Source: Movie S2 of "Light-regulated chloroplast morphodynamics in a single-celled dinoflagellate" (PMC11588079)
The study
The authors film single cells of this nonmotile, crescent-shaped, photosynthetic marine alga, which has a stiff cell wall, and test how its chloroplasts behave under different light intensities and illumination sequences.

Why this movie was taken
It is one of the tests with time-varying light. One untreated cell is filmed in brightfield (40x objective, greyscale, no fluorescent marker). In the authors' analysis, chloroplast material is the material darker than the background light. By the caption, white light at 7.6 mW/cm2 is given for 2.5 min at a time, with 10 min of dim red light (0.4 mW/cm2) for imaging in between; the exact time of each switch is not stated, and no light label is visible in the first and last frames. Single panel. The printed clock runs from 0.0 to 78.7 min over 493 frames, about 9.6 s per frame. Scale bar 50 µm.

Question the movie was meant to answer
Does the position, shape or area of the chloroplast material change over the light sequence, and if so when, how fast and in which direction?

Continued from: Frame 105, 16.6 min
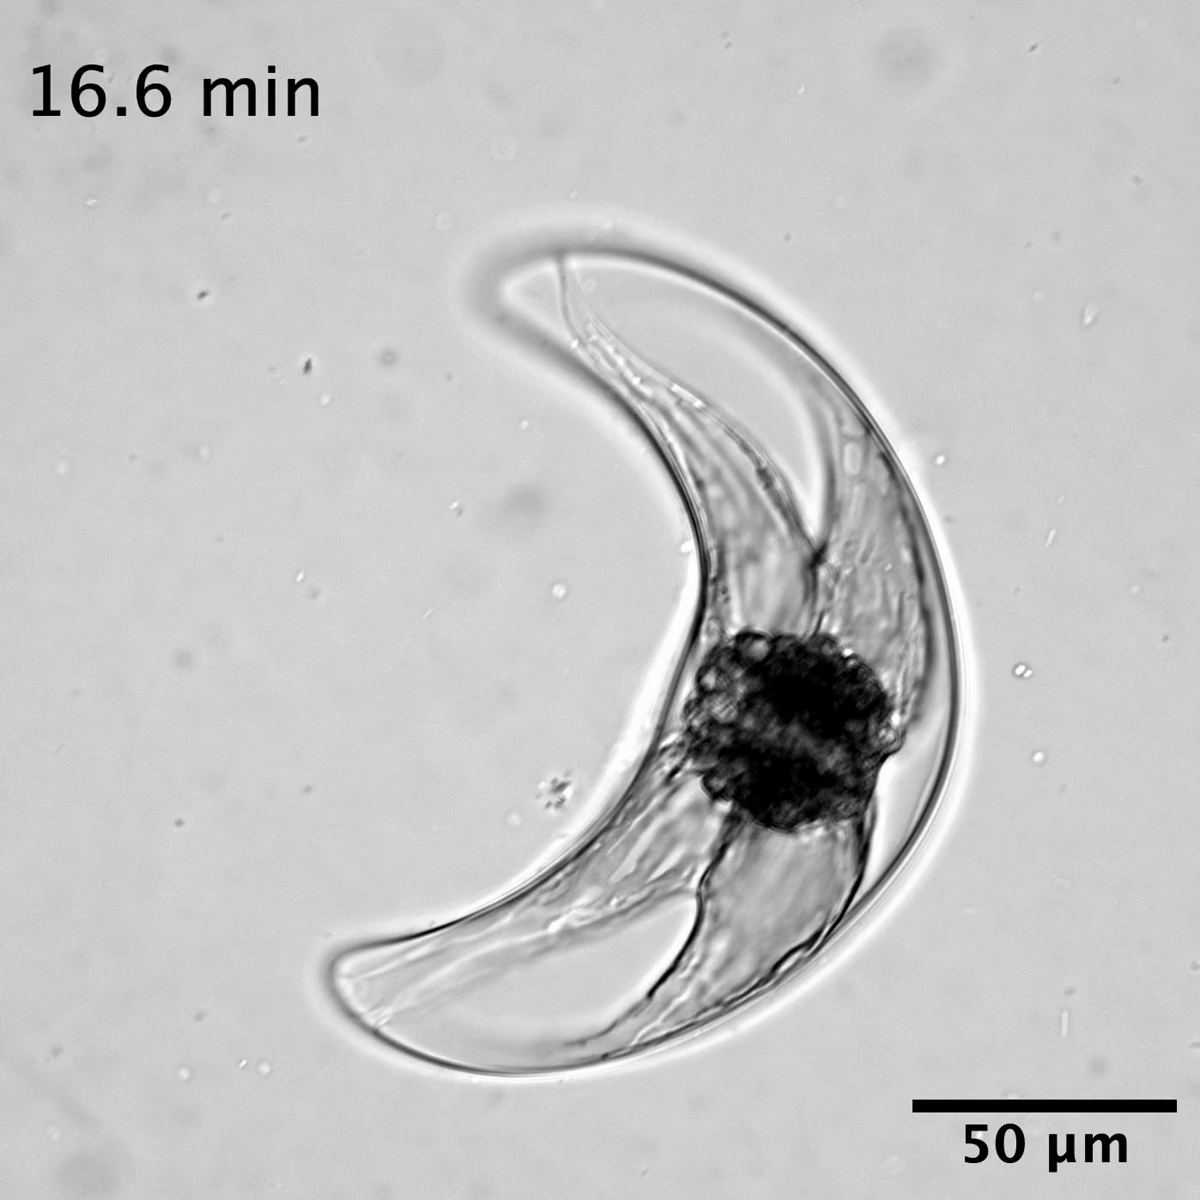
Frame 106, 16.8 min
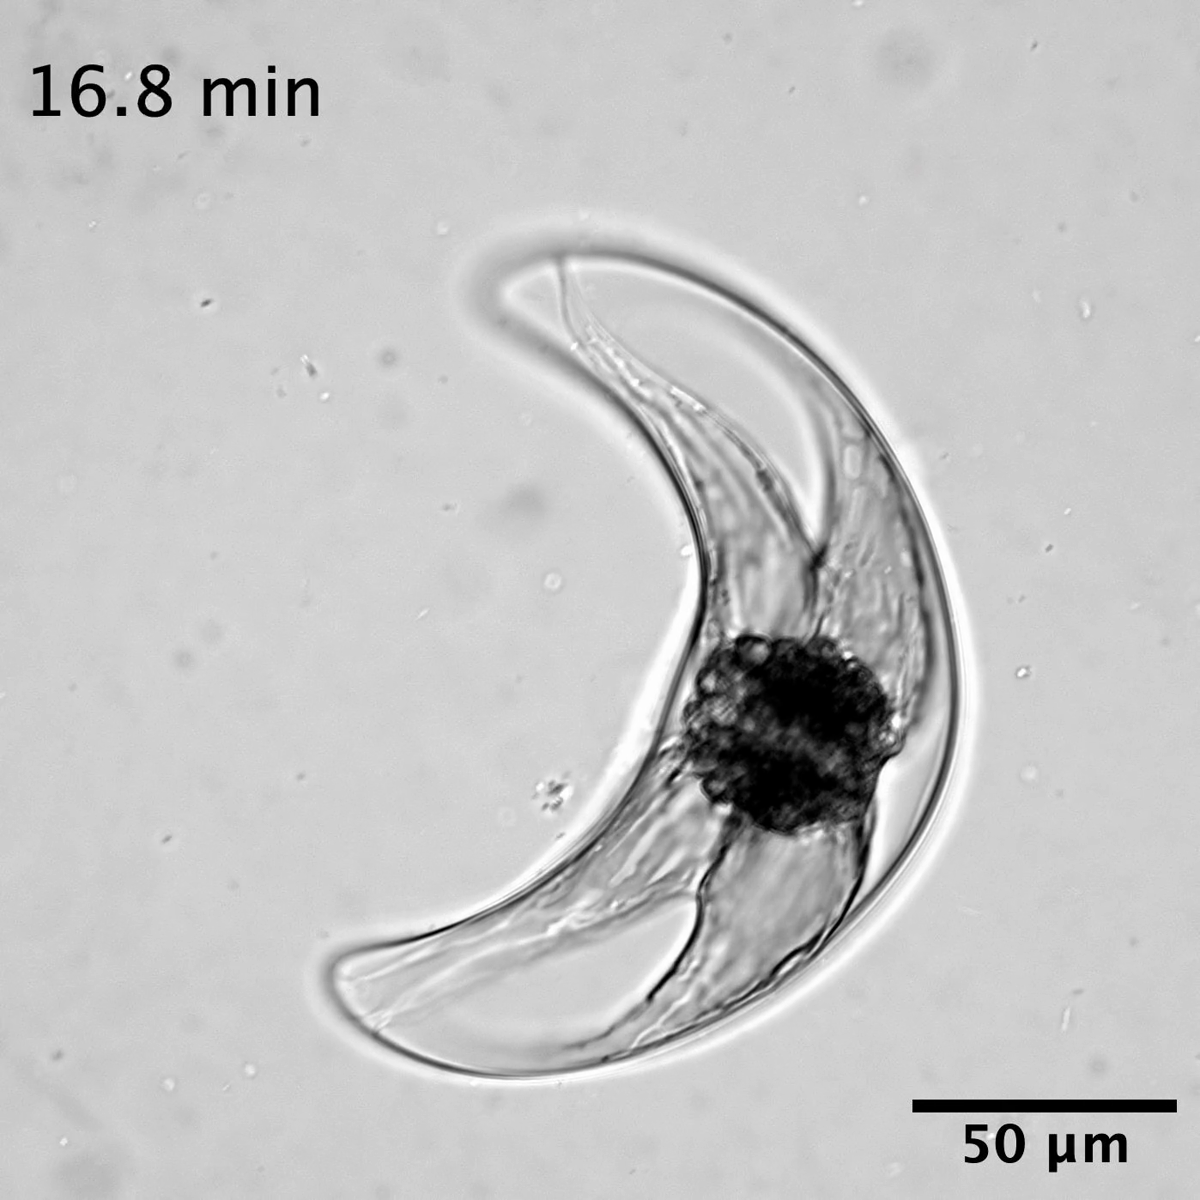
The cell shows no further visible spreading of its chloroplasts over this ten-second step, about five minutes after the white light ended. The central mass retains its outline, its width and individual rounded lobes along its margin, including the paler ones facing the concave wall, and the arm strands keep their extent. The half-micrometre displacement of the mass is shared by the wall and main strands, so it reflects movement of the whole field.

The thick strands bordering the vacuoles also keep their course, with only slight changes in the fine granular texture between them, no larger than the traffic already seen in dim red light. The network has been creeping outward at a fraction of a micrometre per minute, so a step this short cannot reveal it; stillness here does not mean that recovery has stopped.

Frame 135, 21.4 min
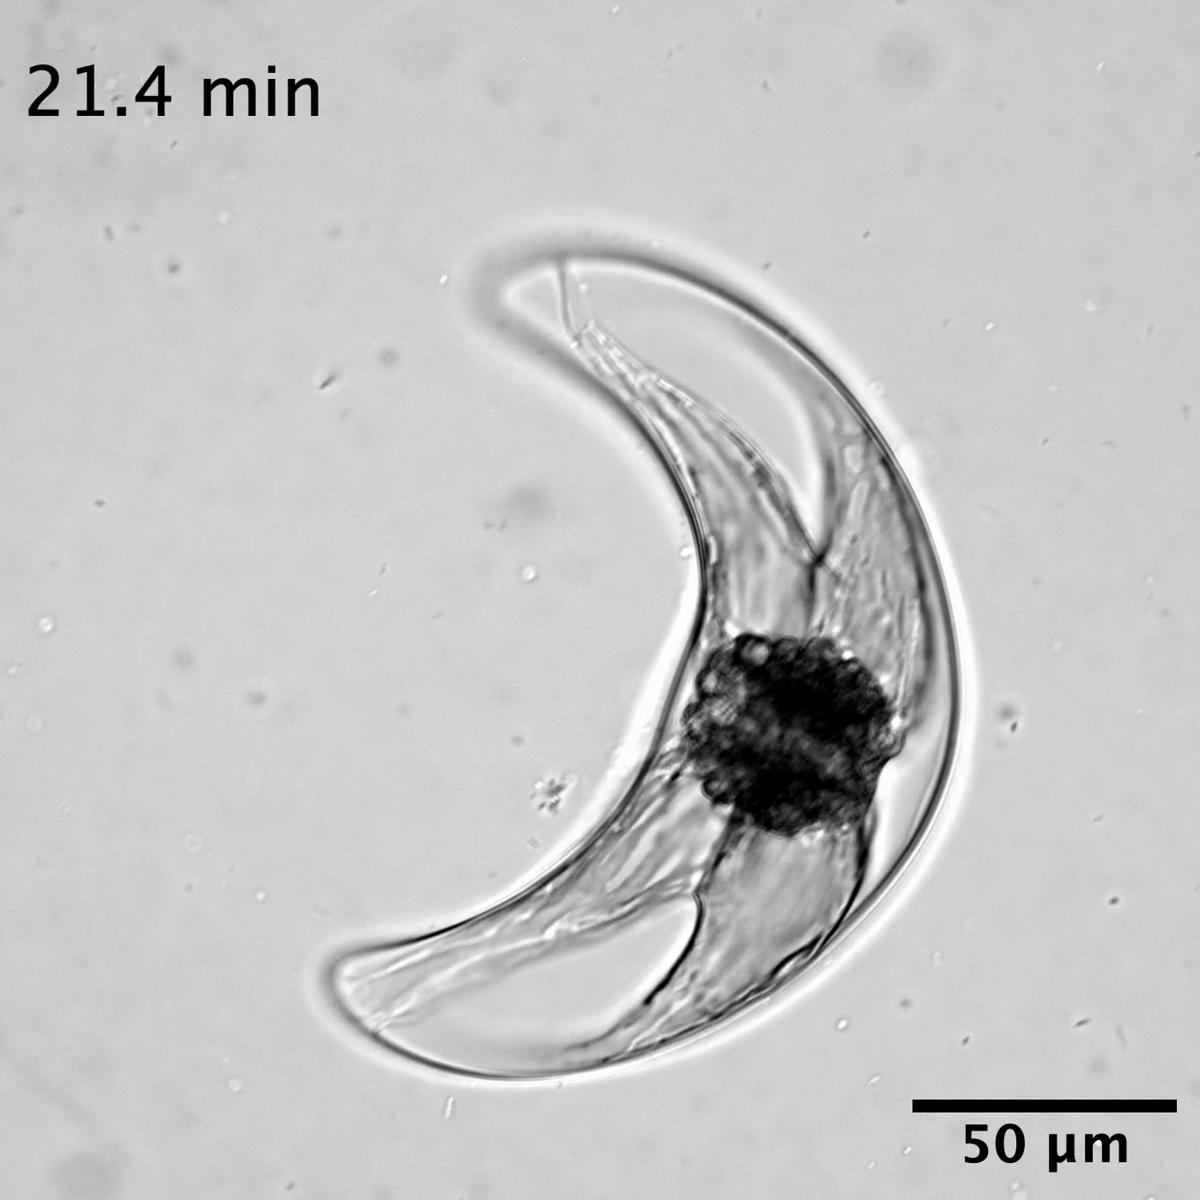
The cell goes on re-extending its chloroplast network through almost the whole dim-red period that follows the first pulse. By 21.4 min, more than nine minutes after the white light ended, the upper arm and the middle of the lower arm have regained roughly two thirds or more of the contrast they lost relative to the zone beside the central mass. The mass itself, still about 40 µm wide with the same marginal lobes, has paled at its rim and its dark outline has shrunk by about 5%. Material gathered by the pulse has therefore moved back out along the strands. The lower tip lags and remains clearly paler than before the pulse.

Dim red light thus allows spreading, at about 0.2 µm per minute on average, but ten minutes is a little too short for full recovery. The coarse network of the pulse has become fine and striped again, beads shift along the strand toward the upper tip, and vacuole edges keep their course, so the material probably returns along an existing scaffold.

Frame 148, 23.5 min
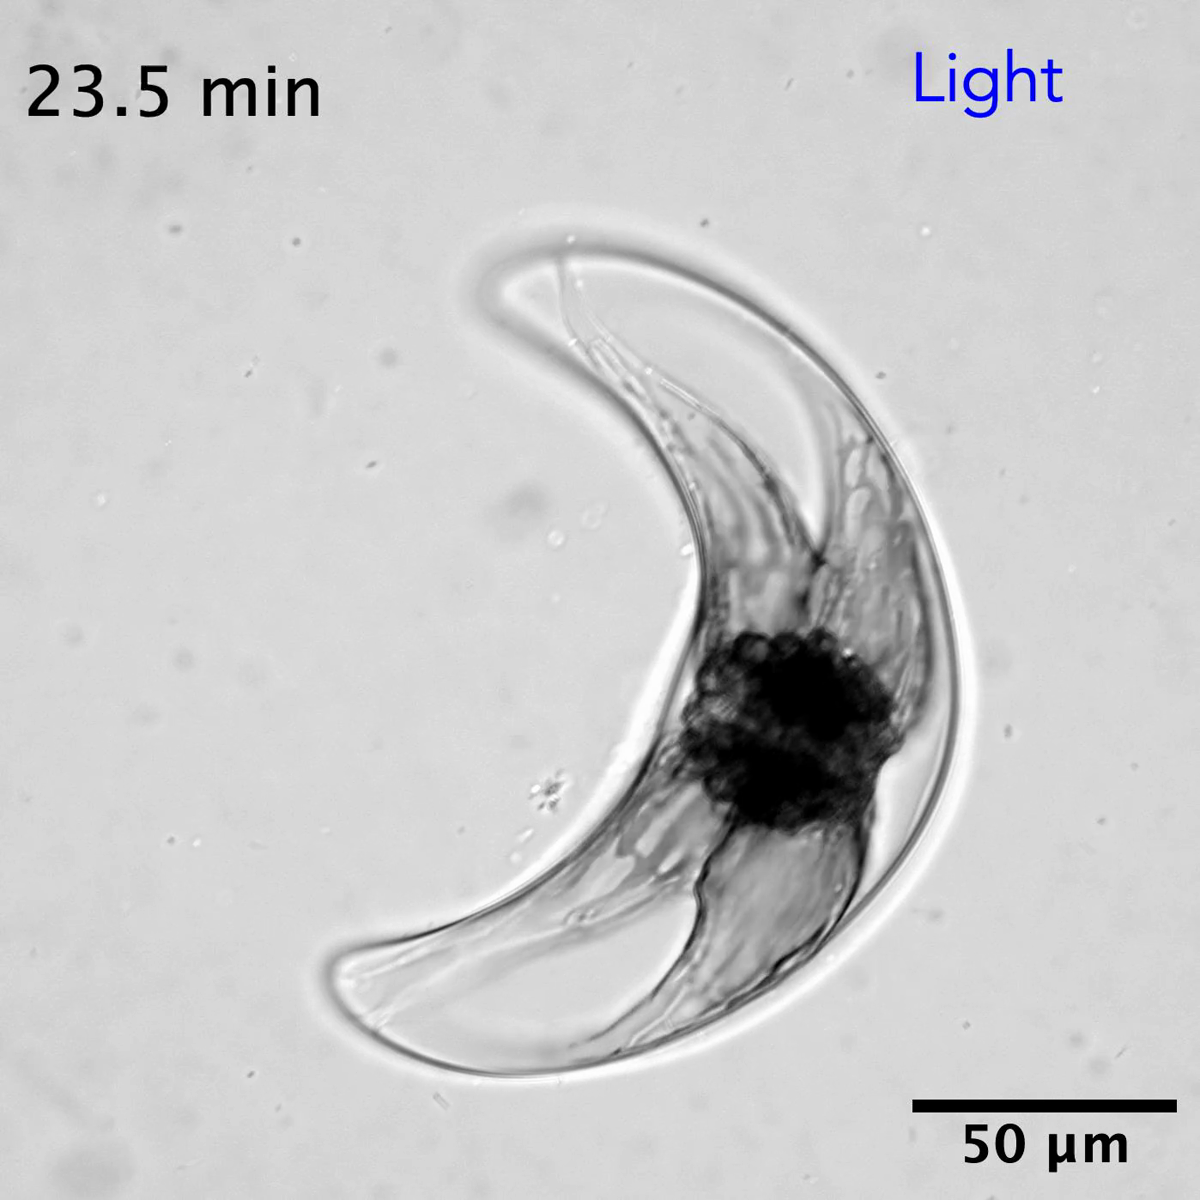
The cell retracts its chloroplast network again when the second white-light exposure begins at about 21.6 min, which strengthens the case that light is the trigger. The lower arm starts to pale within about 30 s and the upper within about 50 s, slightly sooner than the first time. By 23.5 min the zone 30–50 µm out has lost about 45% of its absorbance in both arms and the lower tip about half, while the zone beside the central mass gains 4–10%, its rim over 20%, and its dark outline grows by about 6%. The average position of the arm material moves inward by about 3 µm. All of this happens entirely under white light, so the lighting switch cannot account for it.

The strands draw together into thicker bars separated by rounded or elongated pale gaps, on the convex side and beside the concave wall, as the network shortens. The response is somewhat deeper than the first. The cell may be partly primed, or the incompletely recovered network may simply have less distance to travel; one repeat cannot tell. The central mass stays in place and takes up the incoming material.

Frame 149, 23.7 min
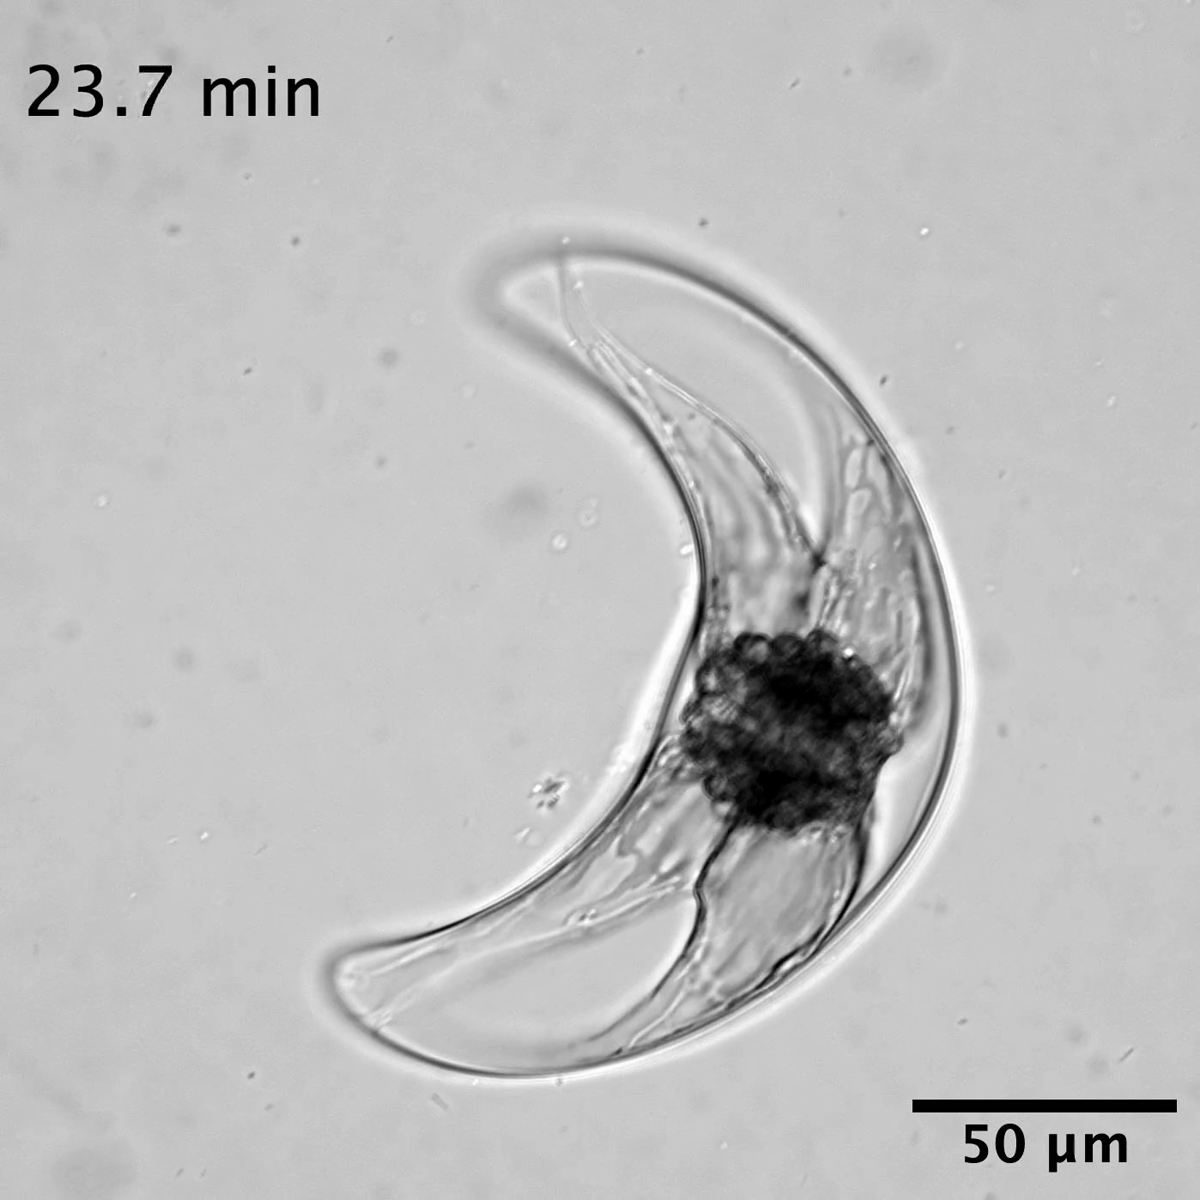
The second white-light exposure has just ended, and the cell carries its contracted chloroplast network into the dim red period. The thick strands and rounded or elongated gaps on both sides of the central mass keep nearly the same shapes across the switch, including the elongated gaps beside the concave wall, and the outer arms stay pale. The retraction is therefore a physical rearrangement that outlasts the white light, at least by seconds. If it relaxes as it did after the first pulse, the material should return outward over many minutes.

The outline, place and marginal lobes of the central mass match across the step. Its interior suddenly looks paler and more lobes can be made out, but this coincides with the change of illumination, probably because the pigments absorb the red light less strongly than the white, so it is not evidence that the chloroplasts have loosened or spread.

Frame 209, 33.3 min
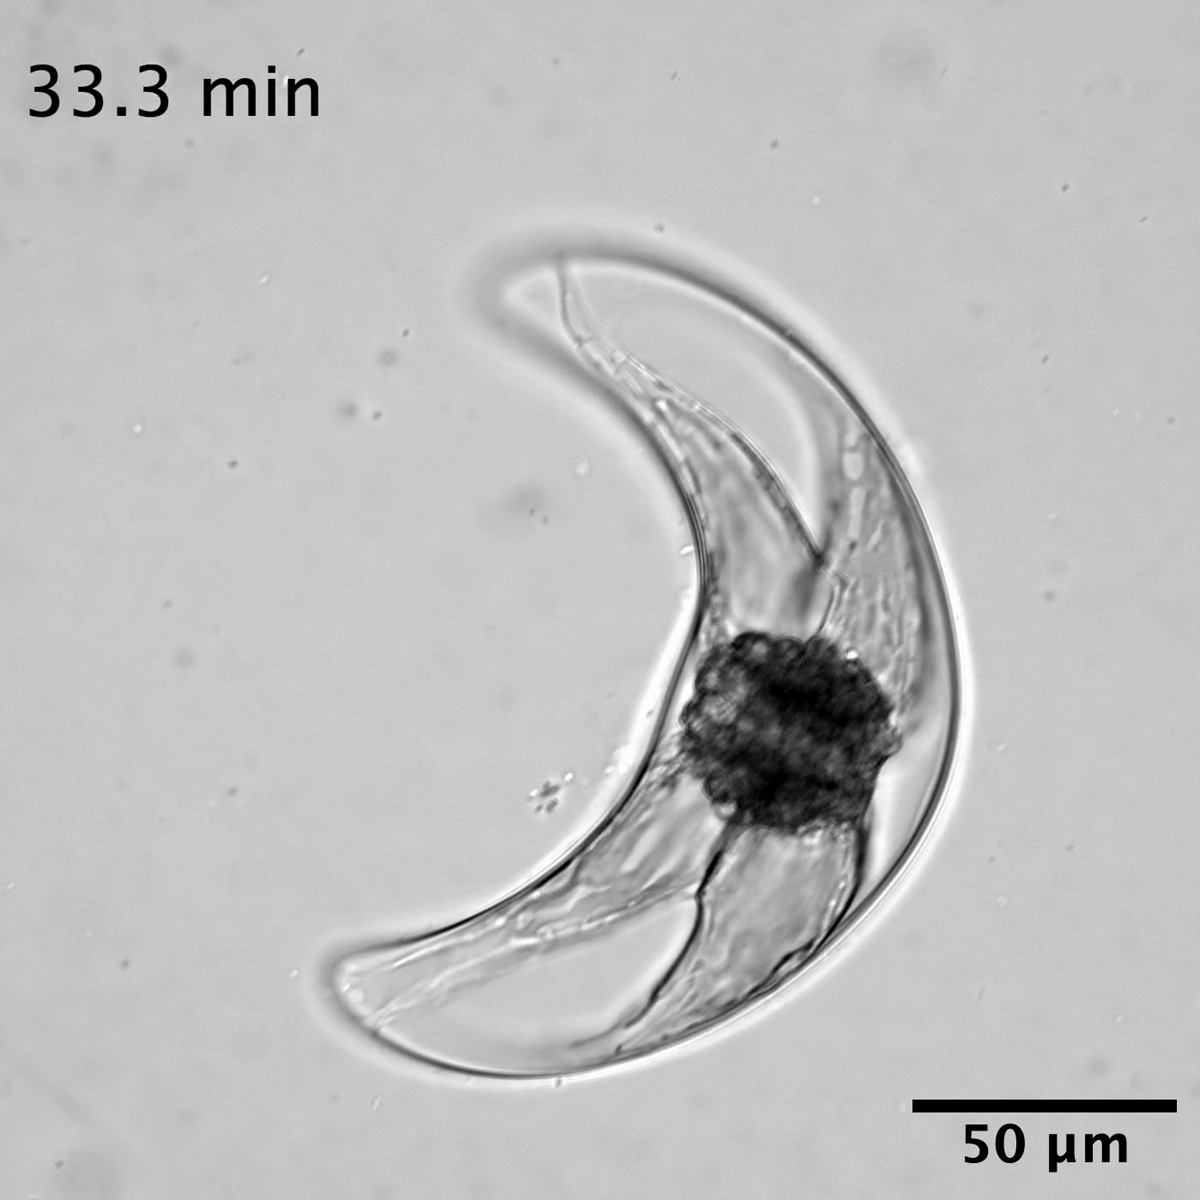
The cell re-extends its chloroplast network again during the dim red period after the second white pulse. As before, almost nothing changes in the first minute. The arm material then moves outward, by about 2 µm on average by 33.3 min, at 0.2–0.3 µm per minute, roughly a tenth of the speed of retraction. The upper arm and the middle of the lower arm darken while the rim of the central mass pales. The granular junction below the upper vacuole smooths into a narrower band, and the gaps on the convex side become less distinct, although elongated gaps persist in the lower arm.

Recovery is again incomplete. The balance between outer and inner arm ends a little below where it stood before this pulse, and the lower tip has hardly refilled since the second contraction. Two pulses ten minutes apart are therefore beginning to leave the chloroplasts more central than at the start. The mass keeps its place and a width near 40 µm, losing about 4% of its dark area as material leaves it.

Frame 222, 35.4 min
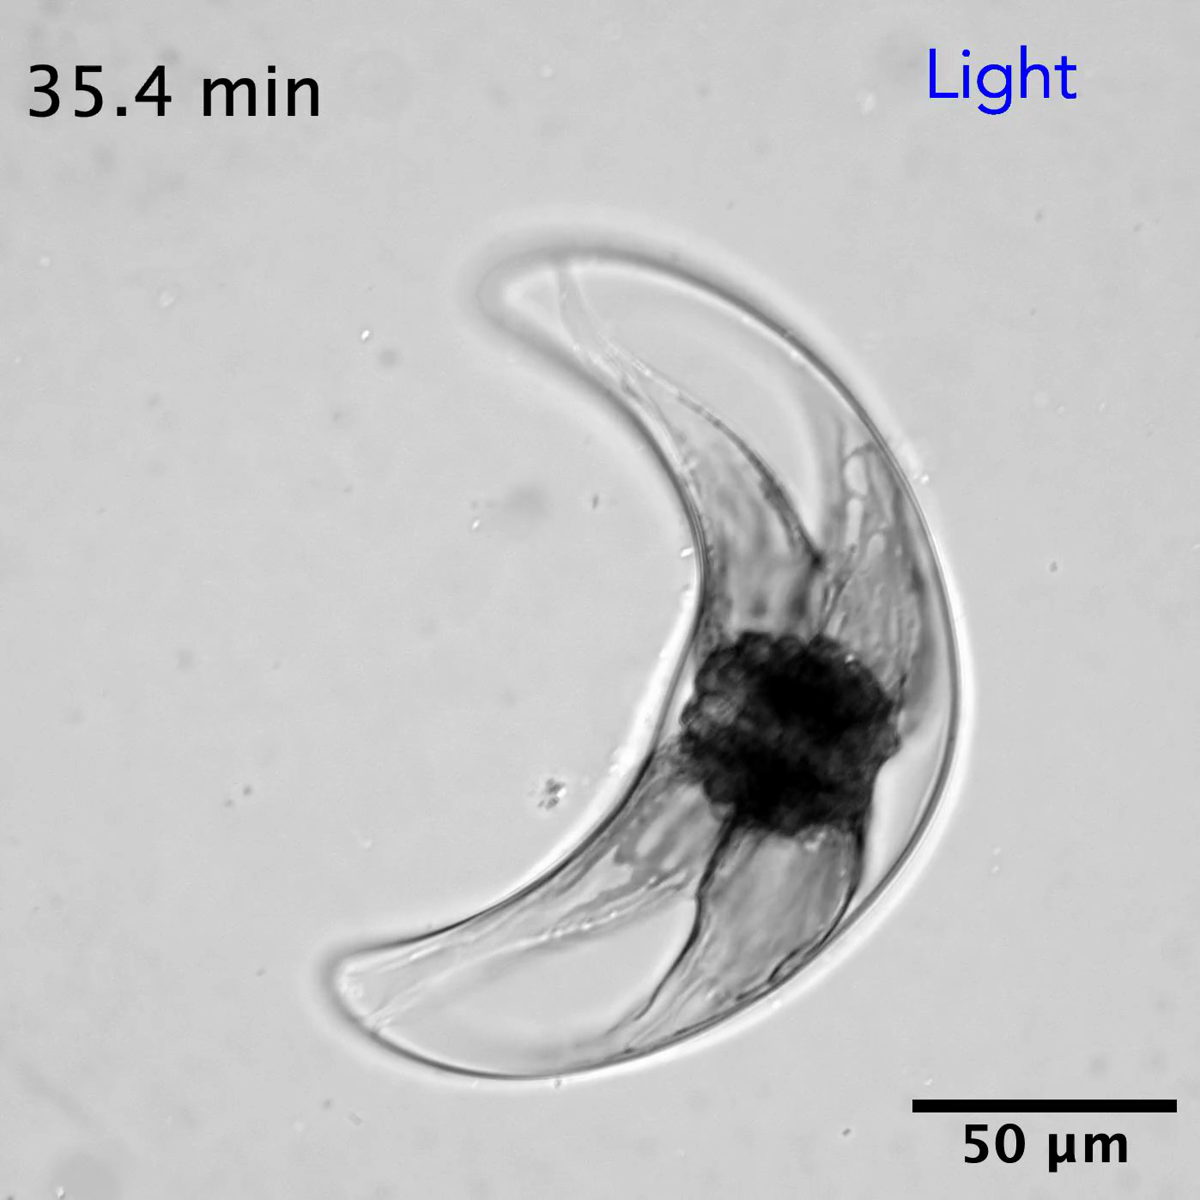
The cell retracts its chloroplast network a third time, so the link to white light no longer rests on coincidence. The exposure begins at about 33.4 min. The lower arm starts to pale within about 30 s and the upper within about 40 s, and by 35.4 min the zone 30–50 µm from the central mass has lost 46–47% of its absorbance and the lower tip about half. The zone beside the mass changes little or gains slightly, its rim gains over 20%, and the dark outline of the mass grows by about 5%. The response is as deep as the second, so the cell has not become insensitive, even though the network began only partly recovered.

Thick strands now separate smooth pale gaps in the lower arm and on the convex side, and dark patches gather between the upper vacuole and the mass, as shortening strands pile up near the centre. Strands near both tips look thinner because chloroplast material has probably left them, though a small focus change could add to this.

The mass keeps its place. It is the collecting point of the contraction and is not itself relocating.

